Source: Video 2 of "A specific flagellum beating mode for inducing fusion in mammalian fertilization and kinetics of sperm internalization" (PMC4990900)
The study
The authors pair one capacitated mouse sperm with one metaphase II oocyte stripped of its zona pellucida, and image the encounter live to follow gamete contact and what comes after it.

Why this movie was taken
It is one of several example movies of individual sperm-oocyte pairs, used to compare how sperm move once on the oocyte. It is a single-panel greyscale transmitted-light (bright field) view, apparently the off-chip assay in a drop of M2 medium, seen from the side: the large round cell is the oocyte, and the sperm has its head at the oocyte surface and its flagellum extending away. Sperm came from Acr-EGFP males (EGFP in the acrosome); the one used was chosen because it lacked EGFP, meaning it was acrosome reacted. Wild-type oocytes were preloaded with the DNA dye Hoechst 33342, but no fluorescence is shown here. No clock or scale bar; frame interval not stated. About half of the 700 frames are repeats. The paper gives an egg-fitting well of 80 µm diameter, a rough guide to oocyte size.

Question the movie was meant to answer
How do the flagellum and head of this sperm move while it is in contact with the oocyte membrane?

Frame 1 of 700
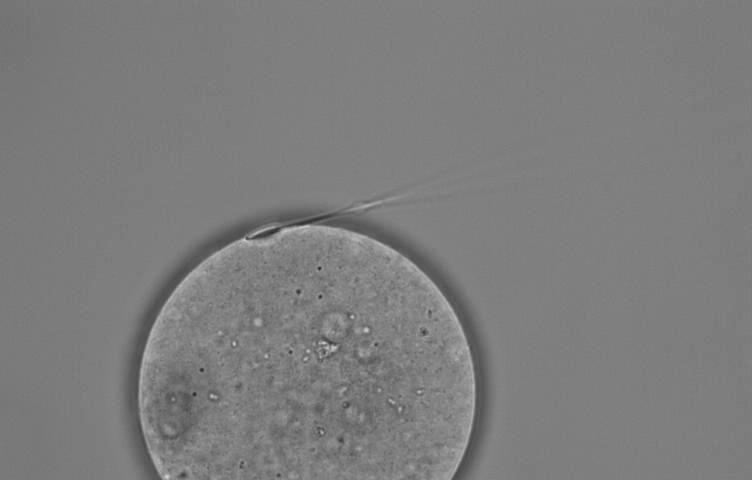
The sperm is holding its head against the oocyte's bare plasma membrane while its flagellum beats, so the pair is at the contact stage. The oocyte is arrested in metaphase II and has lost its zona, so its membrane is directly exposed. The sperm was selected as acrosome reacted, the state that in mouse work exposes IZUMO1, which binds JUNO on the oocyte; oocyte CD9 also supports fusion. Dynein motors slide the axoneme's microtubules to bend the flagellum, and those bends push and rock the head. The experiment asks how this mechanical drive moves the head at the contact, and by comparison across pairs, whether it matters for what follows.

Here the head lies almost flat along the oocyte surface, seen as a slender profile in what looks like a shallow dip, which suggests close apposition, perhaps with slight indentation. The proximal flagellum leaves almost tangentially as a single sharp line, then fans into several faint traces, so its distal part is probably swinging faster than the camera can freeze. The oocyte is round and smooth-edged, with no obvious cortical bulge under the head. Bright field cannot show adhesion molecules or membrane merger, so one frame cannot tell whether the sperm is firmly bound or already fusing.

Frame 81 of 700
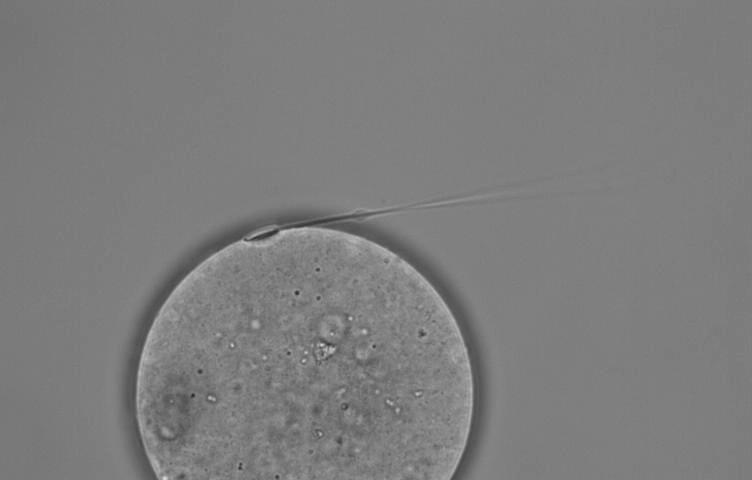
The head stays put while the flagellum's beat changes, which suggests that adhesion at the contact is resisting the push. For most of the interval the flagellum keeps sweeping the same fan, broken once, around frame 35, by a brief partial narrowing. Late on, its midpiece tilts a few degrees toward the oocyte surface and the distal fan narrows, so the tail looks straighter for longer. Both times the oocyte and head shift together toward the head end, by about 0.3 and then 0.5 µm (taking the oocyte as 80 µm wide), so the cell probably moves because the tail pushes it. The head keeps its flat pose in the same shallow dip, showing no clear sliding or rotation.

The smaller sweep could be a real drop in bending, a shift in beat phase, or a turn of the beat plane toward edge-on; one viewpoint cannot separate these. The small swelling on the tail lies about a midpiece length behind the head, so it is probably a cytoplasmic droplet near the junction with the principal piece. The tail still blurs distally, so dynein-driven beating has probably not stopped, and nothing here shows fusion.

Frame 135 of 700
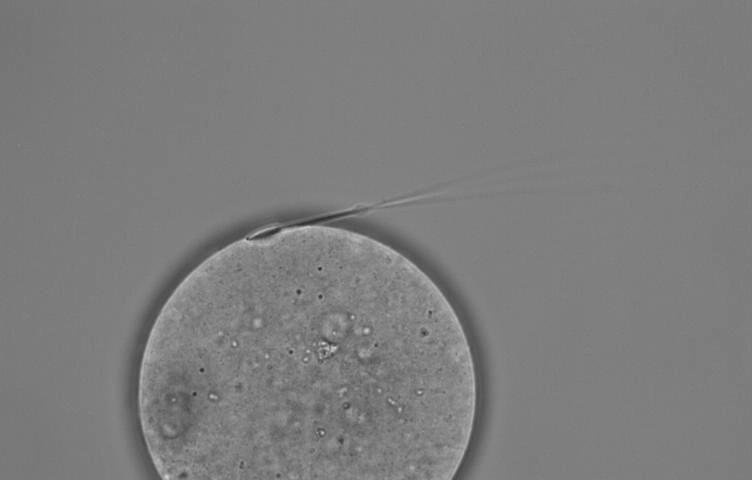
The sperm is cycling between beat states rather than winding down. The tail fans out again with its midpiece lifted a few degrees away from the oocyte, returns briefly to the straight, lowered pose around frames 113–119, then lifts and fans once more. The narrow sweep I noted at frame 81 was therefore probably a recurring phase of the beat, not a lasting loss of bending.

The head keeps its flat pose in the same shallow dip, so most of the tilt is taken up behind it, probably by flexing at the neck and midpiece. The oocyte, with its cytoplasmic inclusions, moves back while the tail fans and is displaced toward the head end again, by about 0.4 µm, when the tail straightens, so it is being rocked back and forth. Head and oocyte move together, which fits a contact firm enough to transmit dynein-generated force to the much larger cell, although stage or fluid movement could contribute. Nothing here shows membrane fusion.

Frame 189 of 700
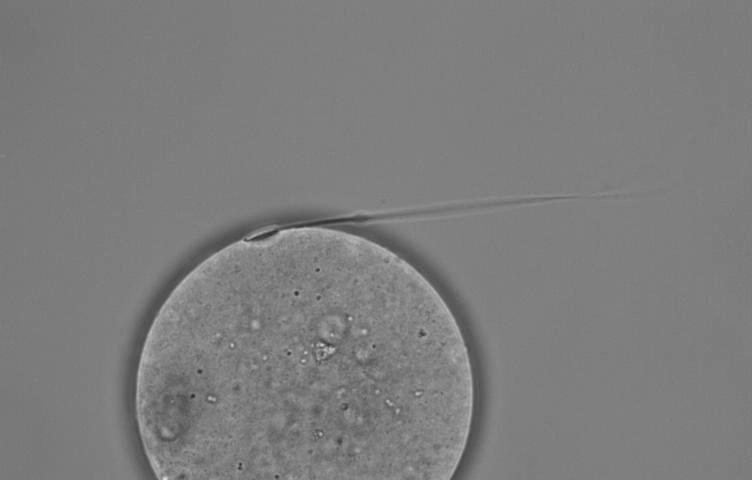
The sperm keeps switching between two beat postures while its head stays bound, and each switch now tracks a small movement of the oocyte. The flagellum fans with its midpiece raised, drops once to the straight, lowered pose, fans again, and ends lowered. In both lowered moments the oocyte, its inclusions and the head sit displaced together toward the head end, by roughly half a micrometre if the oocyte is about 80 µm wide; they return while the tail fans. This repeated pairing makes flagellar force a better explanation than stage drift. Most likely, the changed bend redirects thrust through the neck into the contact.

The lowered tail is not idle: here it blurs into a narrow spindle pinched near its distal end, suggesting low-amplitude bending with little side motion at that point. The head still lies flat, without clear sliding or rotation relative to the membrane. The lowered poses are too sparsely sampled to give a period, and fusion remains untestable in bright field.

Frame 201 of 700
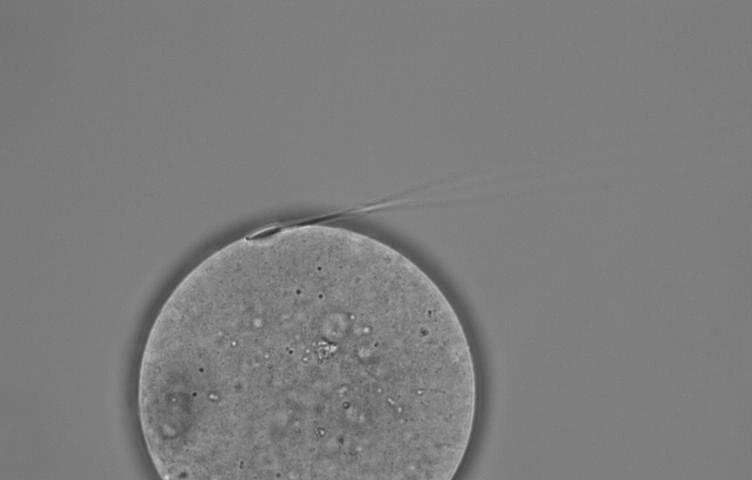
The sperm leaves its lowered, narrow-beating state and returns to the wide beat, and the oocyte moves back as it does so. The flagellum holds the lowered pose for a few frames while its spindle thins almost to a line. It then opens abruptly into a fan with the midpiece tilting up, and that beat persists. The lowered pose is therefore a short sustained state, not one blurred stroke; what switches it, whether dynein regulation or a turn of the beat plane, cannot be seen.

The oocyte, its inclusions and the head start back toward the tail side around the switch and then settle, again by roughly half a micrometre. This supports flagellar thrust passing through the contact. Some inclusions also sharpen, so the oocyte may roll slightly or shift in depth. The head keeps its place and flat pose on the membrane, so most of the change in angle is probably absorbed behind it, at the neck and midpiece.

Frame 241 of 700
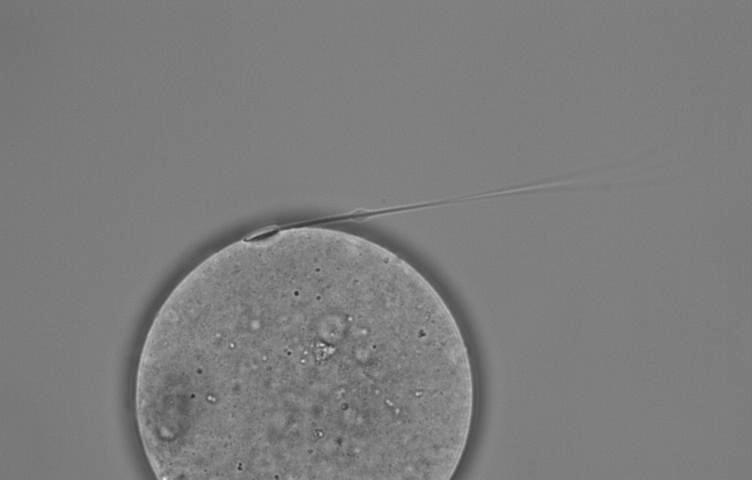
The sperm keeps up its wide beat for most of this interval, then drops quickly into the lowered posture, and the oocyte is displaced with it. While the flagellum fans, head and oocyte barely move; in the last few frames, both are shifted by roughly half a micrometre toward the head end and slightly inward. That is roughly along the tail's axis, as expected if the new bend directs more thrust forward through the neck into a firm contact. Stage drift again fits poorly, because the movement coincides with the switch.

In the lowered state, the midpiece and the start of the principal piece stay straight and sharp, and only the distal tail fans. Visible bending is thus mainly distal, perhaps because dynein-driven bends grow toward the tip, although a turn of the beat plane could hide proximal bending. The droplet-like swelling also reappears sharply. The head remains flat in its dip without clear sliding or rotation, and nothing indicates fusion.

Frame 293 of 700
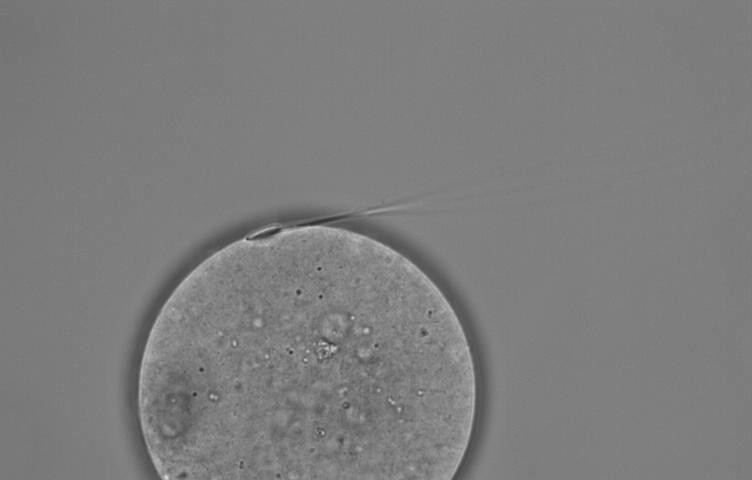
The sperm goes through two more full cycles of its beat states, and the oocyte is displaced each time the tail lowers. The flagellum leaves the lowered posture and fans, drops back briefly around frame 263, fans again, then drops for longer, from about frame 279 to 289, before it is fanning at the end. Lowered visits thus vary in length and come close together here. Oocyte, inclusions and head sit back toward the tail during the fanning, though not all the way between these closely spaced drops. They reach a displacement of roughly 0.5–0.6 µm at each drop, then recover almost fully by the end. This reversible return supports elastic or fluid-resisted pushing through a held contact rather than drift.

During the wide beat, blurring begins near the end of the midpiece and hides the droplet-like swelling, which is sharpest in the lowered posture. Side-to-side bending therefore probably shifts between proximal and distal flagellum, though a turned beat plane could look similar. The head stays flat in its dip without visible sliding or rotation, and nothing indicates fusion.

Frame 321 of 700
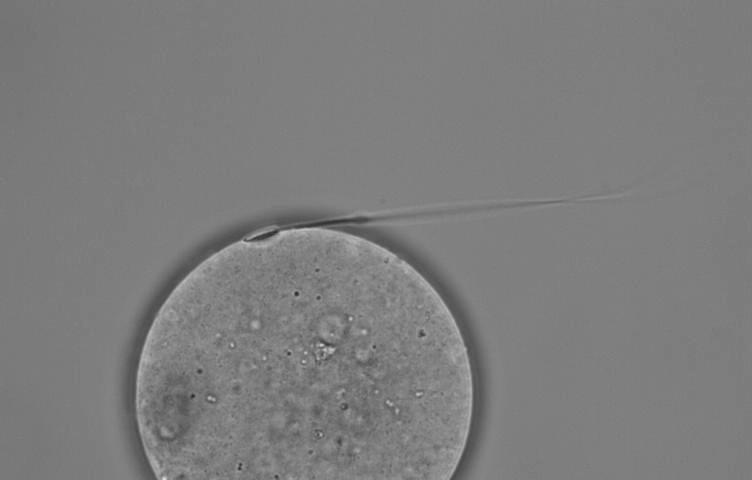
The sperm changes from its wide beat back to the lowered posture, again displacing the oocyte, but this time in two rounds. First the sweep narrows around frames 301–305 as the midpiece dips only part of the way; the oocyte shifts by about 0.35 µm, then returns as the tail widens again. The sweep then narrows a second time, the midpiece lowers fully, and the distal tail blurs into a spindle pinched near its tip. The oocyte, its inclusions and the head now shift together by about 0.6 µm toward the head end and slightly inward. A partial lowering thus gives a partial push, which suggests that thrust into the contact is graded with tail posture, although sweep width and midpiece angle change together here and cannot be separated.

The droplet-like swelling is also visible while the midpiece is still raised or only partly lowered, so proximal bending probably varies within the wide-beating state too, or the beat plane turns. The head stays flat in its dip without clear sliding or rotation, so the contact appears to hold, while fusion remains undetermined.

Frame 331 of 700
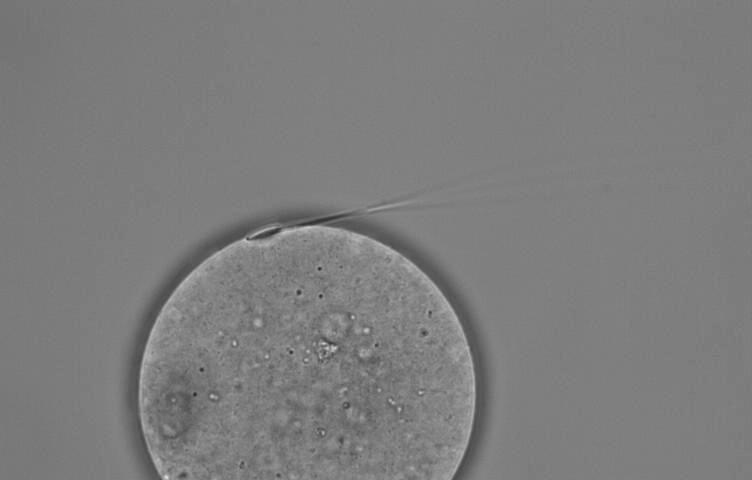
The sperm releases its lowered, pushing posture and resumes the wide beat, and the oocyte recoils with it. The switch follows the sequence seen at frame 201: the distal spindle thins almost to a line, with the droplet-like swelling sharp. The tail then opens and the midpiece lifts, while the swelling is lost in the blur. A repeat suggests that this quiet moment is a regular exit from the lowered state, though a beat plane turning edge-on could produce the same narrowing.

The oocyte does not move while the tail is a thin line, but it has made about a third of its return by the first open frame. With its inclusions and the sperm head, it shifts in all by about 0.65 µm toward the tail side and slightly outward, completing the return shortly after the midpiece is fully raised. Recoil therefore begins with the change of posture and trails it only slightly, as expected of a large cell relaxing against fluid drag once forward thrust falls. Some inclusions sharpen again, so it probably also rolls or changes depth slightly. The head stays flat in its dip without clear sliding, so the contact holds; fusion remains undetermined.

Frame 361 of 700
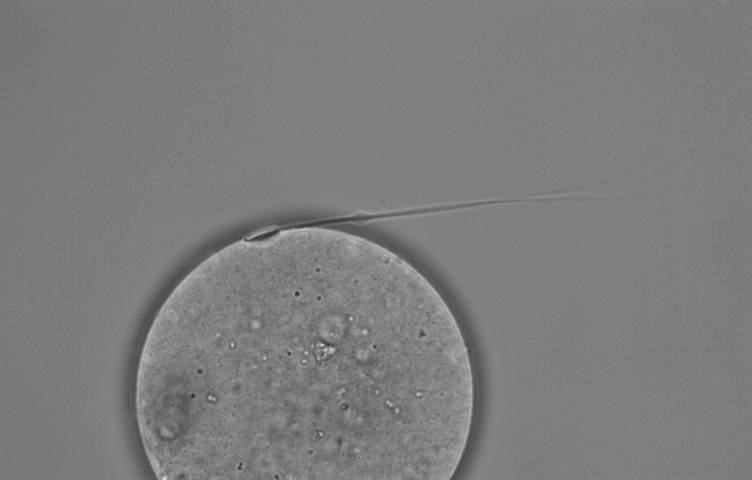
The sperm holds its wide beat for most of the interval, then drops back into the lowered, pushing posture, and the bound oocyte moves with it. While the flagellum fans with its midpiece raised, head and oocyte stay almost still, so the recoil at frame 331 was essentially complete. The sweep then narrows, the droplet-like swelling reappears and the midpiece begins to lower, with the first trace of oocyte movement. Most of the shift, roughly half a micrometre toward the head end and slightly inward, comes as the midpiece finishes dropping, which again links midpiece angle to thrust.

The midpiece and proximal principal piece are now straight and sharp, while the distal tail still fans, as on entry at frame 241. Dynein-driven bending has therefore probably retreated distally rather than stopped, though a turned beat plane remains possible. The head keeps its flat pose, with no slip I can resolve beyond the oocyte's own shift. Fusion remains undetermined.

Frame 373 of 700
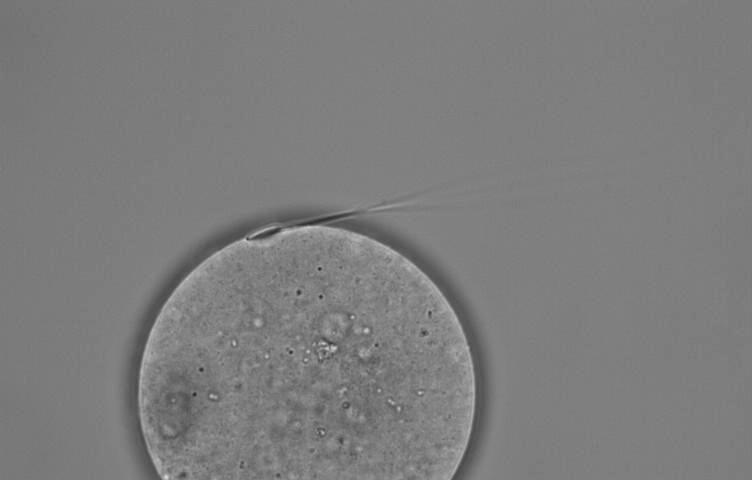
The sperm makes only a short visit to the lowered, pushing state before returning to its wide beat, and the oocyte again recoils as forward thrust falls. For the first half, the midpiece stays low and straight and the droplet-like swelling sharp, while the distal sweep slims toward a line that flares only near the tip, and the oocyte holds its displaced position. Side-to-side blurring then begins just behind the midpiece and hides the swelling; the midpiece lifts and the tail opens into a full fan. Dynein-driven bending has probably spread back to the proximal flagellum, though a turning beat plane would look similar.

Oocyte, inclusions and head start back as this blurring begins and the midpiece starts to lift, covering about a third of the return at that point. In all they shift together by about half a micrometre toward the tail side and slightly outward, trailing the midpiece only slightly, as at frame 331. An inclusion sharpens too, consistent with slight rolling or a depth change. The slimming before the tail opens resembles the exits at frames 201 and 331, so a quiet phase may be a usual way out of the lowered state. The head stays flat without clear slip; fusion remains undetermined.

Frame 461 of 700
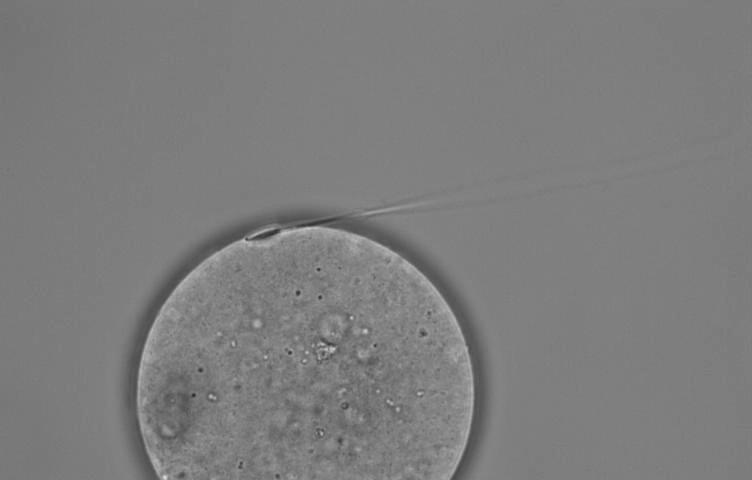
The sperm keeps alternating between its two beat states, and head and oocyte still move together. The tail drops to the pushing posture, fans with its midpiece raised, drops again into a slim spindle, fans, then lowers only part of the way. In the two clear drops the oocyte and its inclusions sit about half a micrometre toward the head end; they return during each fan, so the pushing still leaves no resolvable lasting displacement. The third, partial lowering outlasts both: from about frame 441 the midpiece is only partly down and the tail keeps a narrow sweep, yet the oocyte is held displaced by 0.4–0.5 µm until it starts back at the end. The oocyte is now displaced for about 40% of the interval, so the pushing state is not rare, although the wide beat remains the commoner one.

The current posture is the start of an exit: the fan is narrow and reaches far along the tail, the midpiece is only partly raised, and the oocyte has just begun to recoil. A partial lowering can thus hold the cell almost as far over as a full one, so thrust probably varies with tail posture but not in simple proportion to midpiece angle. The head stays flat in its dip without clear slip or rotation, so adhesion appears to hold; fusion remains undetermined.

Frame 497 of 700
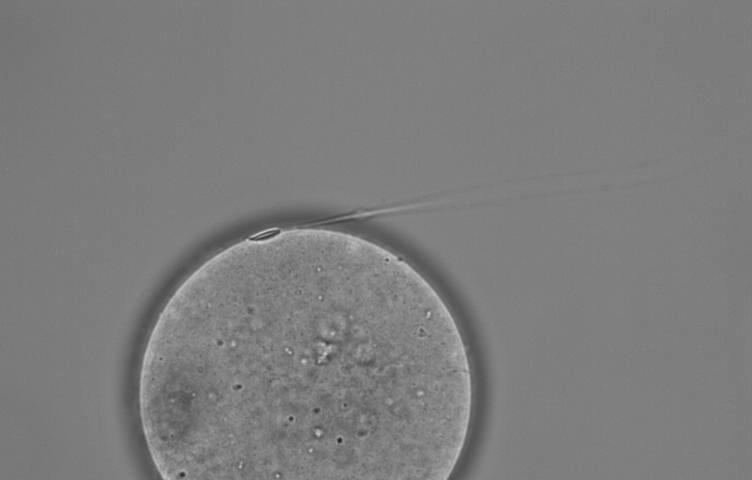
The sperm completes another cycle of its two beat states while still pushing on a held contact. It first fans with the midpiece raised, and oocyte and inclusions finish recoiling, by about 0.45 µm. The sweep then narrows, the droplet-like swelling sharpens and the midpiece drops; the oocyte moves with it, starting as the sweep narrows and reaching about half a micrometre toward the head end. Tail and oocyte thus move together, as expected when the tail pushes a cell whose contact does not slip. Finally the tail slims and reopens into a fan.

Late in the lowered phase, inclusions that were dark turn bright while others sharpen, the neck fades, the head becomes a crisp oval and the oocyte outline shrinks slightly. Because these change together, they most likely mean refocusing, or both cells moving in depth, rather than oocyte shrinkage or sperm head entry. The oocyte's response to this last fan, and any small head slip or roll, therefore cannot be judged. The head stays at the same site, and fusion remains undetermined.

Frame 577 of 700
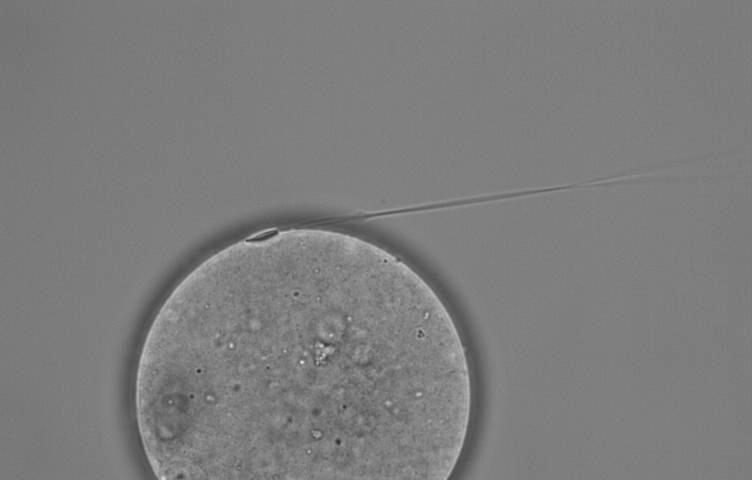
The sperm stays attached and goes on cycling between its two beats, pushing the oocyte each time the tail drops. The tail fans with its midpiece raised, lowers into a narrower sweep, lifts and fans again, then ends lowered. Inclusions deep in the cytoplasm sit toward the tail side during the first fanning stretch, step toward the head end at the first drop, and lie farthest that way now, at least half a micrometre from their recoiled position. Net thrust through the neck therefore still reaches the oocyte.

The current tail is nearly straight to a distal pinch, beyond which it flares, so the visible side motion is mostly near the tip; dynein activity there has probably not stopped.

The oocyte outline enlarges again as the head and inclusions sharpen, supporting a depth or focus change over real shrinkage at frame 497. The head's changing thickness probably has the same cause, so it cannot establish rolling. The head holds its site without clear slip, and fusion remains undetermined.

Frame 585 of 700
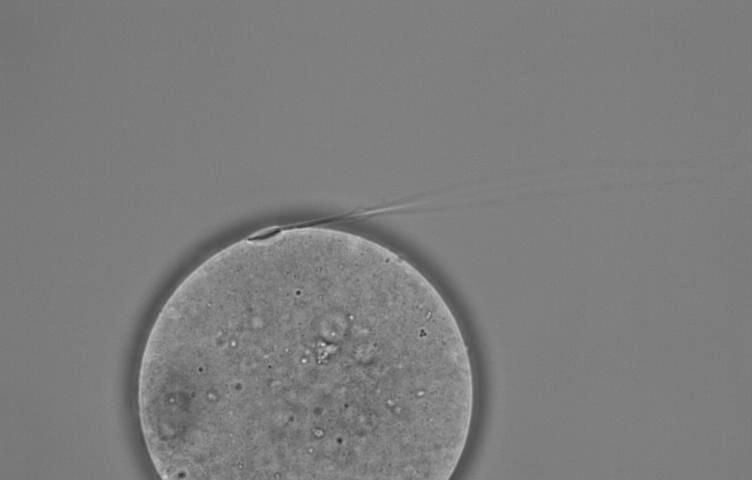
The sperm leaves its pushing posture for the wide beat again, and the oocyte recoils as thrust into the contact falls. The pinched tail first slims to a gently curved line, then opens into a full fan as the midpiece lifts. The slim exit of frames 201, 331 and 373 therefore recurs. Oocyte and inclusions shift together by about half a micrometre toward the tail side and slightly outward. Part of this, roughly 0.2 µm, comes while the tail is still slim, so forward thrust probably drops before the fan appears; sweep width alone does not set the push.

The neck, faint at first, becomes a continuous line into the head during slimming, while most inclusions keep their sharpness. That suggests the neck and midpiece moved in depth relative to the oocyte, making an out-of-plane turn of the beat more likely. The head moves with the oocyte, flat and without clear slip; fusion remains undetermined.

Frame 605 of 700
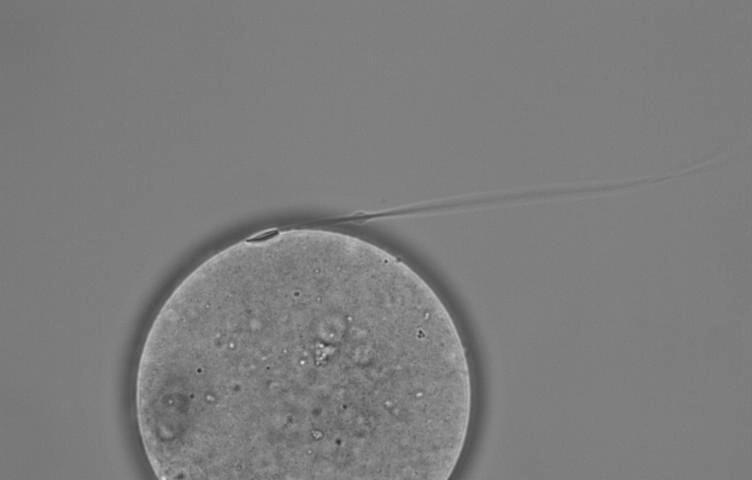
The sperm holds its wide beat for about two thirds of the interval, then re-enters the pushing posture and displaces the bound oocyte again. While the tail fans, head and oocyte first finish the recoil seen at frame 585, by another 0.15 µm, and then creep back only slightly. The sweep then narrows and the droplet-like swelling reappears with little oocyte movement. Most of the shift, about half a micrometre toward the head end and slightly inward, comes as the midpiece finishes lowering. By then the distal tail has broadened again into a spindle pinched near its tip, so beating continues. The largest push coming with a lowered midpiece and a broad sweep favours midpiece angle over sweep width as what directs thrust into the contact, as frame 361 suggested.

The neck, continuous during narrowing, fades once the midpiece is down, the reverse of the exit at frame 585. It probably tilts out of the focal plane, so the two postures may partly reflect a turning beat plane. A few inclusions sharpen too, suggesting slight rolling or a depth change of the oocyte. The head moves with the oocyte, without clear slip; fusion remains undetermined.

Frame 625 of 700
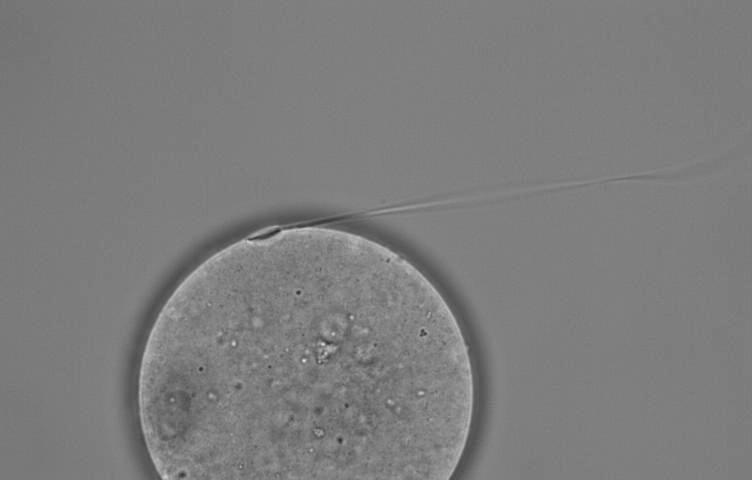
The sperm leaves its pushing posture again, and the oocyte recoils as the midpiece lifts. This pushing visit is one of the longest and strongest so far: for most of the interval the midpiece stays low with the droplet-like swelling sharp, and the oocyte is held at its greatest displacement, about 0.9 µm from where the movie began. Meanwhile the distal tail briefly curls away from the oocyte and then slims. The midpiece then rises slightly. Finally its lift increases, blurring hides the swelling, and the tail opens into a modest fan still pinched near its tip, probably as dynein-driven bending spreads proximally.

The neck sharpens into a continuous line early, yet oocyte and inclusions hold their displaced position until the tail slims, after which they shift about half a micrometre toward the tail side and slightly outward. Bringing the neck into focus is therefore not enough to end the push, so I would treat neck visibility as a poor guide to thrust; midpiece angle remains the better one.

The head keeps its site and its angle to the membrane to within about a degree as the tail lifts, so bending at the neck and midpiece probably absorbs the swing. Fusion remains undetermined.

